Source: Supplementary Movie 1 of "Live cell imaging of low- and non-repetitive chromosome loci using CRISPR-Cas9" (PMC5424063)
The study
The authors use catalytically inactive Cas9 (dCas9), which can be directed to a chosen DNA sequence by a single-guide RNA (sgRNA) without cutting it, as a fluorescent label for genomic sites in living human cells. They test different sgRNA designs and ways of delivering the sgRNAs into cells.

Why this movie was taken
It belongs to the tests of sgRNA delivery. Human osteosarcoma U2OS cells stably expressing dCas9-GFP were transduced with a lentivirus carrying an sgRNA that targets the satellite repeats at centromeres. The single grey channel is dCas9-GFP, both bound to DNA and free. Live cells were imaged by HiLo (inclined-beam) microscopy. The stage was moved by hand to different fields of view during the recording, so shifts of the whole picture and changes of cells come from the operator. There is one panel, with 42 frames; the printed clock runs from 0 to 4100 ms, about 100 ms per frame. Scale bar 9.6 µm.

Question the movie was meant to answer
After lentiviral delivery of this sgRNA, how is the dCas9-GFP signal distributed in the cells, and how much does this vary from cell to cell?

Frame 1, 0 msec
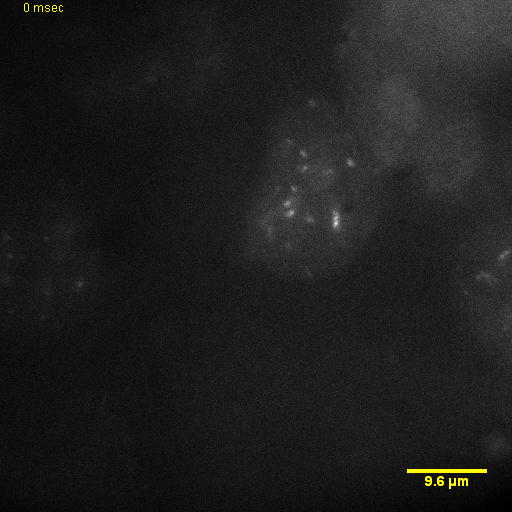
These interphase U2OS nuclei carry a programmable DNA label: dCas9-GFP loads an sgRNA, scans chromatin for PAM sites, and stays where the guide pairs with the exposed strand. A single-copy site would hold only one or a few GFPs. Centromeric satellite DNA repeats its target many times over, so many complexes gather at one locus and outshine the free pool. The guide comes from an integrated lentivirus, so each cell's labelling should depend on how much sgRNA it makes and how much dCas9-GFP it holds. The experiment asks how much that varies between cells.

Labelling is already established here. The central nucleus holds a dozen or more discrete foci over a weak nucleoplasmic haze, which is probably unbound or briefly sampling dCas9-GFP. The foci differ in brightness, plausibly through different repeat numbers or depth in the illuminated layer. One is stretched over 2–3 µm with several bright points, suggesting adjacent centromeres or an extended satellite array. The neighbour to the left has fainter foci, and the one at the right edge has elongated ones. A further cell, beyond the central nucleus, glows diffusely without resolvable foci, but contains one smooth, rounded brighter body about 5 µm across. That is far larger than a centromere and could be a nucleolus, where dCas9-GFP is known to accumulate nonspecifically (PMC10831063). This cell may lack enough sgRNA, or simply lie out of focus.

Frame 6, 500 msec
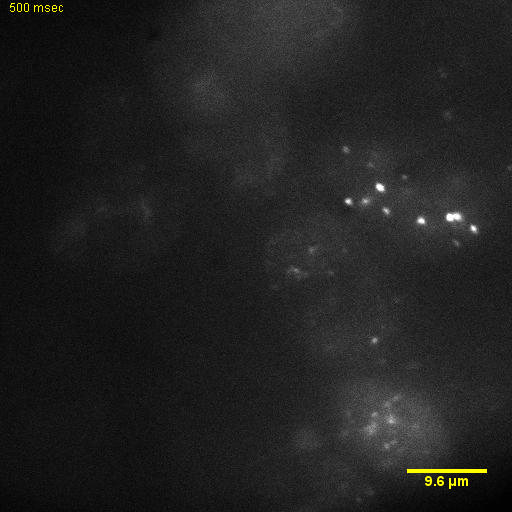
The newly viewed cells split their dCas9-GFP very differently between satellite DNA and the free pool. One nucleus, or two abutting ones, holds eight or so intense, compact foci over little nucleoplasmic haze. Its guide supply probably suffices to load much of its dCas9-GFP onto large repeat arrays. Two foci there nearly touch, perhaps neighbouring centromeres. Farther down, another nucleus shows many weaker foci in a much stronger haze, as expected if dCas9-GFP exceeds the available guide or sites, although out-of-focus light could add to it. Between them, the cell that was at the edge keeps its irregular dim foci.

The originally central nucleus loses most of its foci within about 100 ms as the stage moves, leaving a faint elongated one. In other work, dCas9 stays on matched targets for minutes or longer, so a shift in focus or illumination is far likelier than release. That makes focal depth a serious alternative explanation for the diffuse cell, and a caution when ranking cells by brightness.

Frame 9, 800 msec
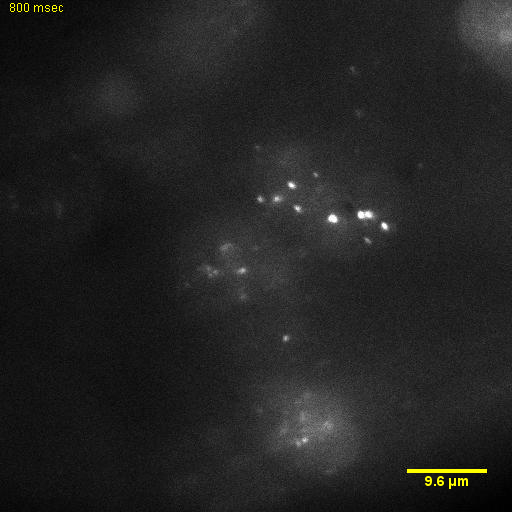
The satellite arrays hold their dCas9-GFP and their places in the nucleus. As the stage carries the group sideways, mostly in the last 100 ms, the intense foci keep almost the same spacing, including the touching pair. That fits stable binding to chromatin-anchored centromeres, which in other interphase cells move little over such short times.

Individual foci do change brightness. In the dim nucleus just below, one faint focus sharpens and another appears beneath it. In the hazy nucleus farther down, some foci fade while a low pair and one to its side stand out. New binding would hardly pick out a few arrays this fast, so the thin illuminated layer is probably sampling centromeres at another depth. One view therefore undercounts labelled arrays. The contrast between strong foci over little haze and weak foci over strong haze survives this change, so it probably reflects real cell-to-cell differences.

A nucleus entering at the edge glows strongly with one indistinct bright patch, suggesting abundant free dCas9-GFP, though it may be out of focus.

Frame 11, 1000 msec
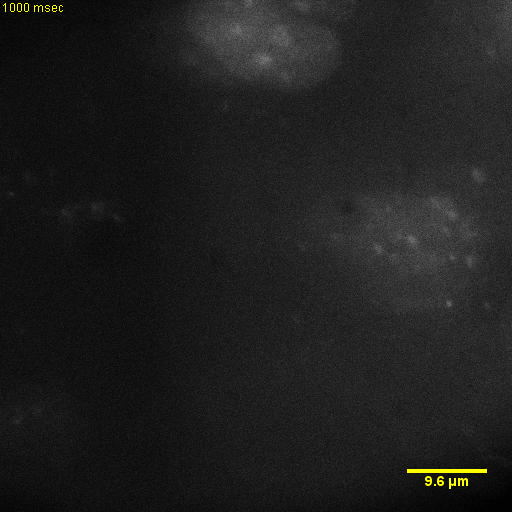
The nucleus that entered glowing holds a large nucleoplasmic pool of dCas9-GFP, but it is not clear that the guide has placed any of it on satellite DNA. At 900–1000 ms its indistinct patch proves to be part of a set of three or so rounded bodies that keep their spacing as the stage moves. They measure about 1.1–1.7 µm across, while the sharpest focus in a neighbouring nucleus in the same exposure is about 0.6–0.7 µm. They could be blurred arrays, or small nucleoli in which dCas9-GFP collects nonspecifically (PMC10831063). Nuclei of the same cell line given a MUC4 guide show similar rounded bodies over strong haze, so this pattern does not require satellite binding.

A newly viewed neighbour holds about ten small, weak foci over a moderate haze, adding an intermediate pattern. Its arrays may be lightly loaded or partly out of focus.

The formerly intense arrays survive as a faint row with the same spacing at the far edge. The hazy nucleus below them loses its nucleoplasmic glow as well as focus brightness. Release would feed the nucleoplasmic pool, so a joint loss points to weaker illumination or defocus. Brightness comparisons between cells are therefore safest at similar field positions and depths.

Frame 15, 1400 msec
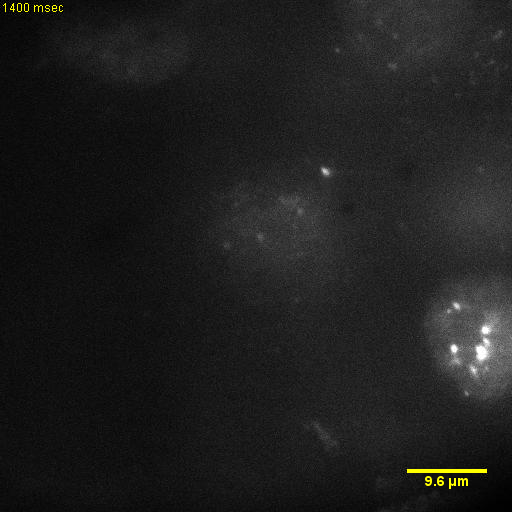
A newly viewed nucleus combines heavy satellite loading with a large free pool: about eight foci, some apparently saturated, shine through strong nucleoplasmic haze. It probably holds ample dCas9-GFP and enough guide to fill its arrays. Strong foci therefore need not come with little haze, so total dCas9-GFP and the fraction bound may vary separately between cells. Several foci flank a darker interior, possibly a nucleolus, which a large share of centromeres adjoin in other human cells (PMC7679138).

The intermediate nucleus corrects my "small, weak foci" reading. By 1200–1300 ms its foci are sharp, and a blurred streak resolves into two arrays roughly 2.5 µm apart, so some elongated signals are separate centromeres. Over the same frames the rounded bodies in the hazy oval nucleus stay broad, mostly 1–2 µm against 0.6–0.8 µm for these foci, and much weaker. That favours nucleoli over satellite arrays there, although the two nuclei may lie at different depths.

By 1400 ms the intermediate nucleus's foci fade while one just outside the visible haze brightens, yet their layout persists. Opposite changes within 100 ms suggest a shift in depth rather than exchange of dCas9. The outlying focus may belong to another nucleus, a micronucleus or a nuclear edge at another depth.

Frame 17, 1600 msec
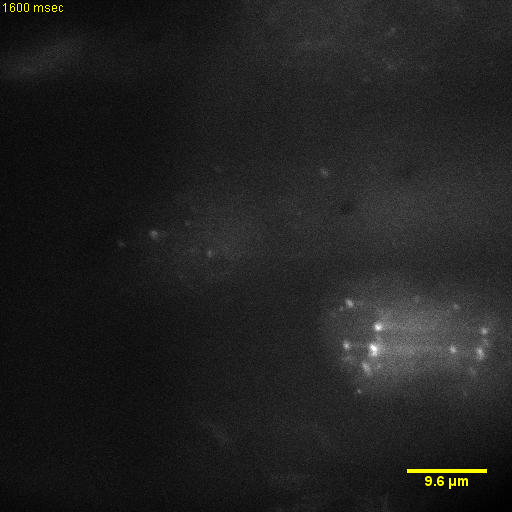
The heavily loaded nucleus keeps its dCas9-GFP on the same satellite arrays. At 1500 ms its cluster is essentially unchanged, with slightly sharper foci. By 1600 ms the cluster appears twice, about 13 µm apart, with matching arrangement and faint joining streaks. This is one nucleus caught at two stage positions within one exposure, not two daughter chromosome sets separating in division. The brighter haze between the copies is probably nucleoplasmic dCas9-GFP smeared by the same movement, and splitting the exposure can explain the weaker foci without any release. The preserved spacing shows the labelled centromeres moving together with the nucleus.

In the intermediate nucleus, one focus holds its brightness while the outlying focus, previously much brighter, falls to two faint images. Sharing the exposure accounts for part of that fall, but the unequal change suggests a different depth as well. This supports the earlier depth explanation, but still does not show which structure carries that focus. Brightness in this frame should not be used to compare guide loading between cells.

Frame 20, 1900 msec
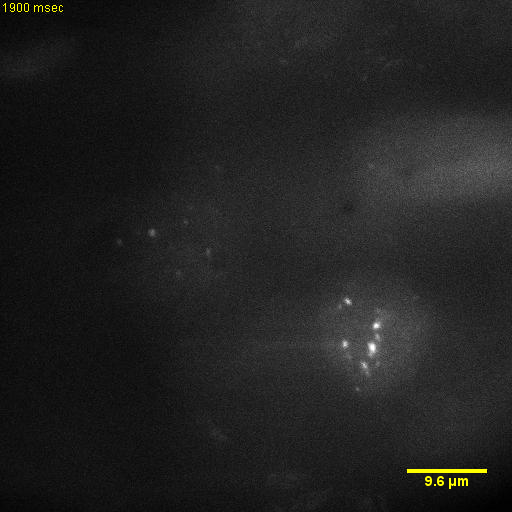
The heavily loaded nucleus keeps dCas9-GFP on its satellite arrays, and by 1700 ms it is again a single round nucleus, confirming that its double image came from stage movement. Its saturated foci keep their arrangement beside the darker interior through 1900 ms, as expected for centromeres anchored in interphase chromatin. By then its foci dim and its haze falls by about a quarter, while foci in the other cells also weaken with no rise in their haze. A faint streak extends from this nucleus and a broad glow sweeps in nearby. Another stage move has probably split the exposure; release from DNA would instead feed the haze.

At 1700 ms the intermediate nucleus resolves about a dozen foci, most weak. The outlying focus stays faint even without a split exposure, strengthening the depth explanation. Cells above hold many small, weak foci, suggesting working guide delivery but light loading, smaller arrays or poor focus. Heavy loading is thus one end of a wide range, and these neighbours share the same exposure.

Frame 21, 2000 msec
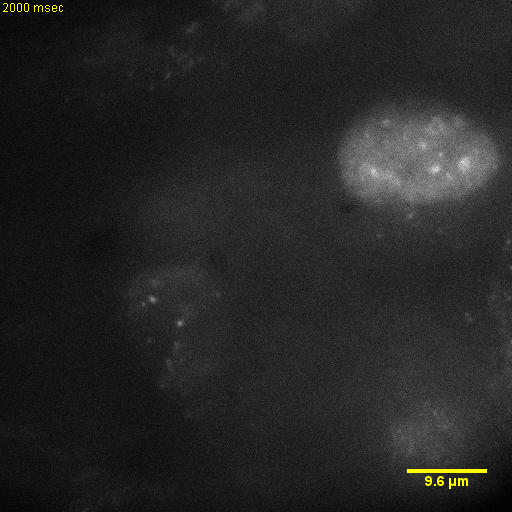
The heavily loaded nucleus still holds dCas9-GFP on the same satellite arrays. The stage has carried it about 23 µm sideways, and the foci keep their spacing almost exactly. Foci and haze have both dimmed sharply, and the former brightest array is now among the weakest while a neighbour stays clearer. Dissociation would feed the haze, so weaker illumination plus a depth shift is likelier; "saturated" described the imaging conditions as much as the loading.

The broad glow proves to be an oval nucleus about 19 µm long, smeared earlier by the move. Its strong, sharply bounded haze nearly hides several weak foci, with three or four clearer ones. The guide evidently reaches centromeres here, but probably a large unbound dCas9-GFP pool lowers contrast; fewer guides or excess protein would look alike. Faint foci just beyond its edge suggest another nucleus, and a dim nucleus farther down shows none clearly.

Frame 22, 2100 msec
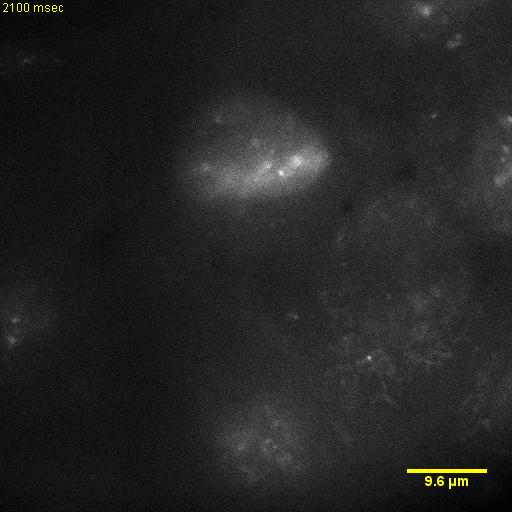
The oval nucleus keeps its dCas9-GFP on the same satellite arrays while the stage carries it about 20 µm: five foci can be matched, with their spacing preserved. Its haze has become lopsided, strong along the lower margin and weak above. Free dCas9-GFP would spread out rather than gather into a band within 100 ms, so the inclined light sheet probably crosses this nucleus at another position or depth. One formerly faint array in the band is now among the sharpest, which fits that reading better than new loading.

The dim nucleus farther down does carry weak foci, correcting my "none clearly"; its guide probably reaches centromeres too, with light loading or poor focus. A newly viewed nucleus at the edge has several brighter, partly elongated foci.

Between them, a cell shows faint thread-like texture and one sharp point. These threads are unlike compact centromeric arrays and may be cytoplasmic autofluorescence, perhaps mitochondrial, so weak signal there should not be counted as labelling.

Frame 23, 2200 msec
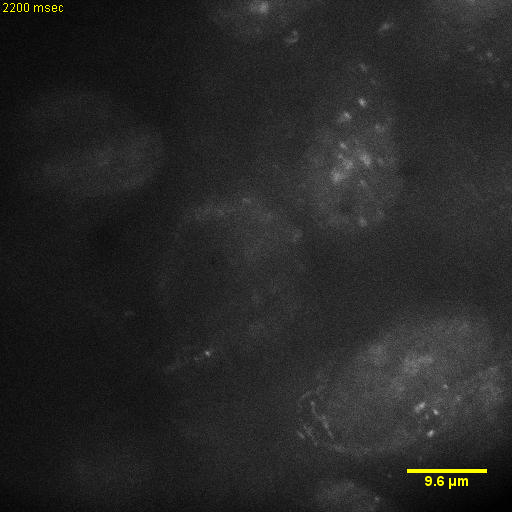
The nucleus previously cut off at the edge proves to be well labelled: the stage has carried the cells about 20 µm, and its earlier foci keep their spacing amid a dozen or so satellite foci over only moderate haze. The guide has clearly reached many centromeres here. Several foci crowd into a central cluster, and a darker area farther down may be a nucleolus.

The oval nucleus beside it loses nearly all its haze and foci together. A free pool could not leave the nucleus that fast, so the strong band at 2100 ms depended largely on illumination or depth.

Between them, the cell that carried most of the threads now shows a rounded nucleus about 18 µm across, with a faint rim and a dim interior holding no clear foci. It probably contains little dCas9-GFP, though this layer may miss its arrays. Its one sharp point lies outside the lower margin, on a residual thread, so it is probably not a centromere.

A larger nucleus, roughly 25 µm long, shows broad haze with blurred patches and a few sharp foci near one margin, perhaps light loading or arrays at another depth. Threads also lie sharply around its far end. Similar perinuclear threads occur in the same cell line given a MUC4 guide, so they do not depend on satellite targeting and are probably cytoplasmic. The sharp marginal points could likewise include cytoplasmic granules.

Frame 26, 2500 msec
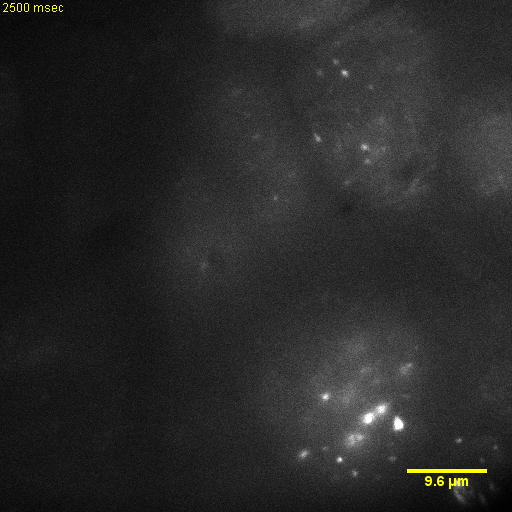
The guide has reached centromeres in a newly viewed group of cells, but very unequally. One nucleus concentrates dCas9-GFP in about a dozen foci over moderate haze: a near-touching pair about 2 µm apart, one saturated irregular focus, and several smaller ones. A larger nucleus beyond it carries only sparse, weak foci, while others glow diffusely with one or no clear focus. Differences in guide supply could explain this range, but the blurred nuclear edges suggest some arrays lie out of focus.

Matched foci in both labelled nuclei keep their spacing from 2400 to 2500 ms as the stage carries them about 15 µm. They brighten on the way, probably from better illumination or focus rather than new binding.

Before that move, at 2300 ms, the earlier large nucleus held its position while its threads and marginal foci faded and its haze fell by about a fifth. Over the same 100 ms most arrays checked in the neighbouring well-labelled nucleus became sharper, though its haze fell too. Weaker illumination alone would not sharpen one nucleus while blurring another, so a depth shift fits best. It does not identify the threads.

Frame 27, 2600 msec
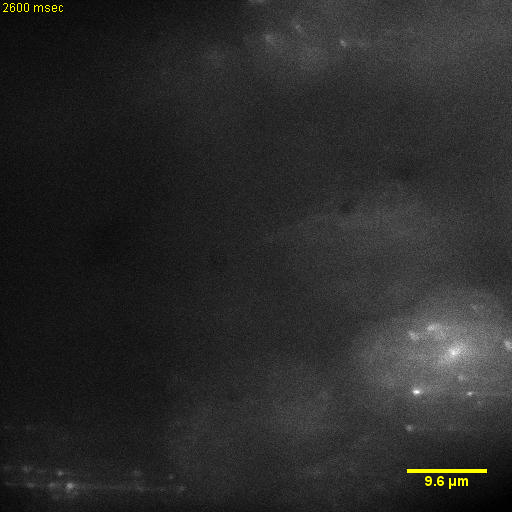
The newly viewed nucleus divides its dCas9-GFP between satellite arrays and a large free pool, so the guide reaches centromeres here without giving clean contrast. About eight foci sit in or near a strong haze. One is sharp near the lower margin, while a broad central one has a soft halo, probably an array or cluster lying out of focus. A weaker focus just beyond the haze could belong to this nucleus at another depth or to a neighbour.

The previous, heavily loaded nucleus cannot be matched with confidence. The stage moved during this exposure: several weak foci in a cell far to the left recur about 13 µm away in the same arrangement, joined by faint lines, and faint trails run from the sharp foci in the new nucleus. The lines are therefore not DNA fibres, and the paired points are not extra centromeres. Sharing the exposure also dims each array, so this frame shows that the guide found its target but not how fully the arrays are loaded.

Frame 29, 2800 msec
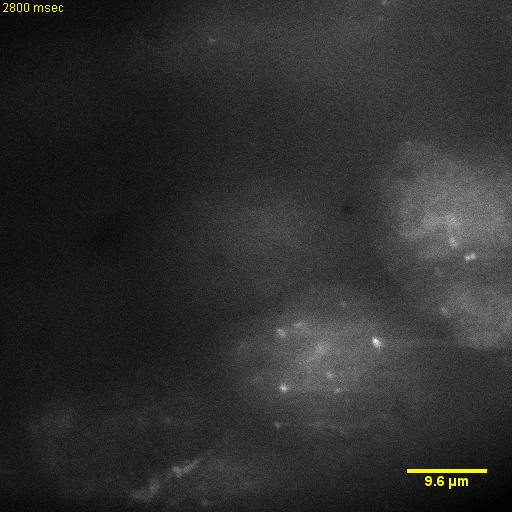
The nucleus keeps its dCas9-GFP on the same satellite arrays while both its focal contrast and its haze rise, then fall. At 2700 ms, with the stage at rest, the foci sharpen and the broad central signal gains a compact core, so part of their earlier dimness came from the shared exposure. The doubled foci in the cell far to the left likewise become single, with nearly twice the contrast, so that nucleus is better labelled than it looked. By 2800 ms the stage has carried the first nucleus about 16 µm with its focus spacing preserved, including the outlying focus. The central array is now weak and diffuse, whereas one at the nuclear margin is the brightest. This reversal fits a different depth or illumination better than selective release.

The guide also reaches the newly viewed nucleus, or two abutting nuclei, but only a few foci stand out from broad haze. One is a pair about 1 µm apart, possibly neighbouring or replicated centromeres. Irregular brighter patches could be blurred arrays or nucleolar dCas9-GFP, a nonspecific accumulation reported in other work even in cells with a labelled target (PMC10831063); it would not by itself show that guide is lacking.

A 9 µm thread sharpens beside dim nuclei, supporting a non-centromeric origin.

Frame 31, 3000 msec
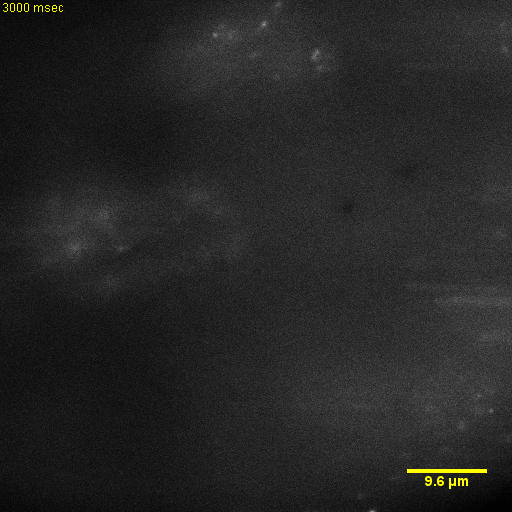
Satellite arrays in the heavily labelled nucleus keep their dCas9-GFP. At 2900 ms, with the cells at rest, most foci sharpen in place and the faint trails disappear, so a shared exposure explains part of the dimming I attributed to depth or illumination at 2800 ms. The central array stays diffuse while the marginal one is intense, so depth probably still matters for that reversal.

In the neighbour with broad haze, the close pair remains two points and the irregular patch gains compact bright spots, making blurred or clustered arrays likelier for part of it. Nucleolar dCas9-GFP remains possible for the rest. The thread now extends about 15 µm, far from a compact centromere.

By 3000 ms these nuclei cannot be matched and streaks show stage movement. The newly viewed cells include one nucleus with several small foci over weak haze and another with blurred foci. The guide probably reaches satellites in both, but their loading cannot be ranked here.

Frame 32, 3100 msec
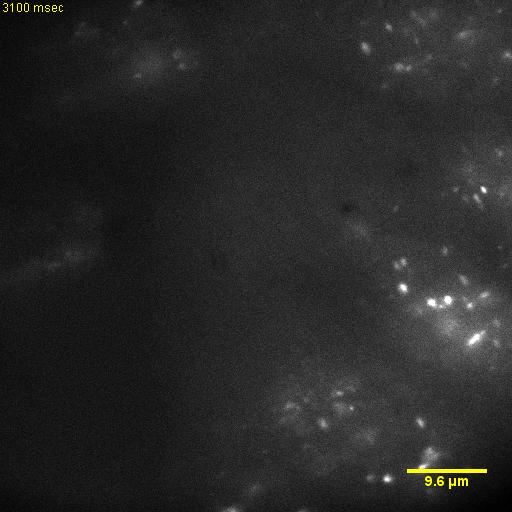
The newly viewed nucleus concentrates dCas9-GFP heavily on satellite arrays, with about ten foci, several of them saturated, over a moderate haze. The previous frame's streaks were probably these arrays smeared as they entered view. One array forms a rod nearly 3 µm long, running diagonally to the sideways stage movement, so smearing cannot explain it. It could be a long or decondensed satellite block, or centromeres side by side. A close pair under 1 µm apart may be replicated sister centromeres or neighbouring ones.

The nucleus below is the one whose weak foci were just visible before. The stage has carried it about 17 µm with focus spacing preserved, and the foci are now clearer, so the guide had already reached these sites and the smeared exposure hid part of the signal. Its arrays remain much weaker than the new nucleus's within the same exposure. That supports real variation in loading, although depth could contribute. Cells carried to the far side dim, probably from weaker illumination there.

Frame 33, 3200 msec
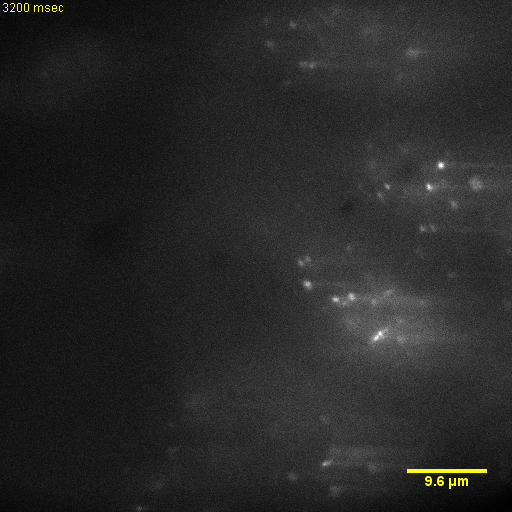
The heavily loaded nucleus keeps its dCas9-GFP on the same satellite arrays while the stage carries it about 11.5 µm, with the close pair and the diagonal rod holding their spacing. As its signal drops out of saturation, the rod resolves into at least two bright points along its length. Because these lie diagonal to the movement, they are unlikely to be a double image; they probably mark adjoining centromeres or an unevenly labelled, extended array. Foci and haze dim together and faint trails point back along the stage path, so a shared exposure explains the loss better than release.

The nucleus at the edge, seen only in part before, also carries guide-directed label: two compact, intense foci and several weaker ones over moderate haze. The weakly labelled nucleus below almost disappears as it moves into the dimmer side of the field. Light loading can therefore fall below detection here, so absent foci do not prove failed sgRNA delivery.

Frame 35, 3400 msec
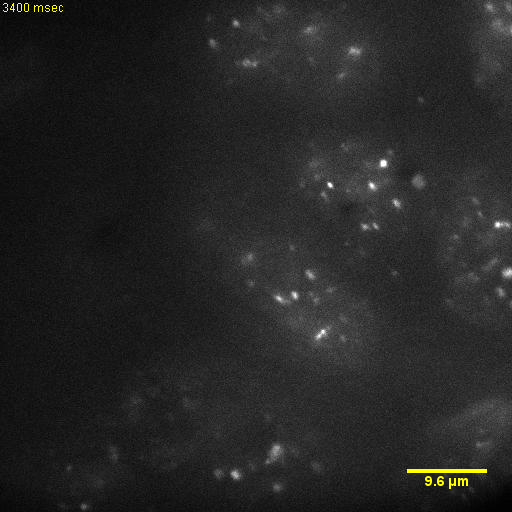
The satellite arrays hold their dCas9-GFP while the imaged depth appears to shift through the cells. At 3300 ms the cells are at rest and foci sharpen in place without trails, confirming that the shared exposure hid signal. By 3400 ms the stage has carried everything about 7 µm with spacing preserved. In the heavily loaded nucleus the close pair blurs into one spot and the intense focus beside it almost vanishes, while a faint array nearby becomes bright and the rod stays double-pointed. Exchange of dCas9 should not favour one array over its neighbour this quickly. Arrays in the nucleus below also brighten strongly.

The upper neighbour now shows about ten foci. Beside it, a round 1.5–2 µm body stays uniform while nearby foci sharpen, so it could be a defocused array, a micronucleus or a cytoplasmic body.

A newly viewed nucleus mixes intense compact foci with weak, elongated ones. The weak nucleus shows faint spots again even farther into the dim side, so field position alone did not hide them.

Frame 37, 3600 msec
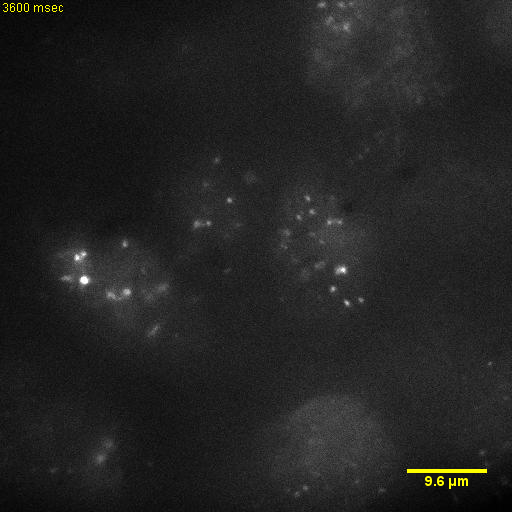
The satellite arrays regain the labelling pattern they seemed to lose at 3400 ms, so their dCas9-GFP almost certainly never left. In the heavily loaded nucleus, the blurred spot resolves into the close pair again and the nearly vanished focus beside it returns to saturation, while the rod fades and loses its two points. Reversal within 200 ms, with spacing preserved over a 20 µm stage move, fits a changing imaged depth far better than release and rebinding. Most of that move was over by 3500 ms, and the foci then sharpened in place.

The upper neighbour, by contrast, loses its brightest foci but keeps a lower pair. The round body beside it moves with the group and stays diffuse, its identity unresolved.

The nucleus mixing compact and elongated foci now shows about fifteen, many small, suggesting effective guide delivery with uneven array size or loading. Another, about 11 µm across, has broad haze and only a few weak points near its lower margin, consistent with abundant free dCas9-GFP or defocused arrays.

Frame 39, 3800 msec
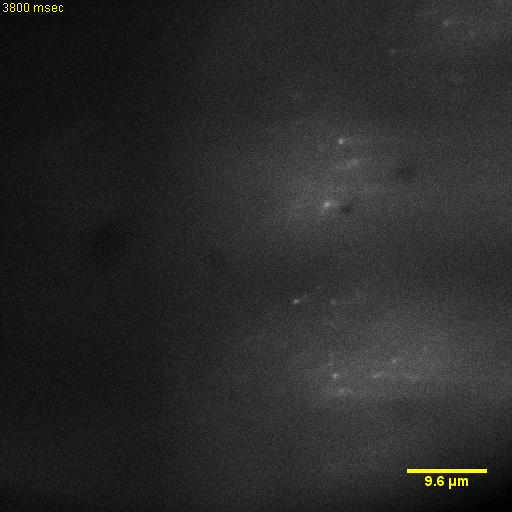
The dCas9-GFP in the heavily loaded nucleus probably remains on its satellite arrays as that cell is carried out of view. At 3700 ms its close pair and its saturated focus survive only as faint images almost exactly where they were, with sideways streaks. These centromeres evidently rested for part of the exposure and were then swept away, so this near-total loss tells us nothing about dissociation.

By 3800 ms a different group is in view that cannot be matched to the earlier nuclei. A few compact foci lie within two broad areas of haze, so the guide probably reaches satellite DNA in these cells too. Trails run sideways from several foci and the nuclear edges are smeared. The sparse foci and strong-looking haze therefore cannot yet be read as light loading or excess free dCas9-GFP. The small dark spots near the upper foci held their image positions while the cells changed, so they are not nucleoli.

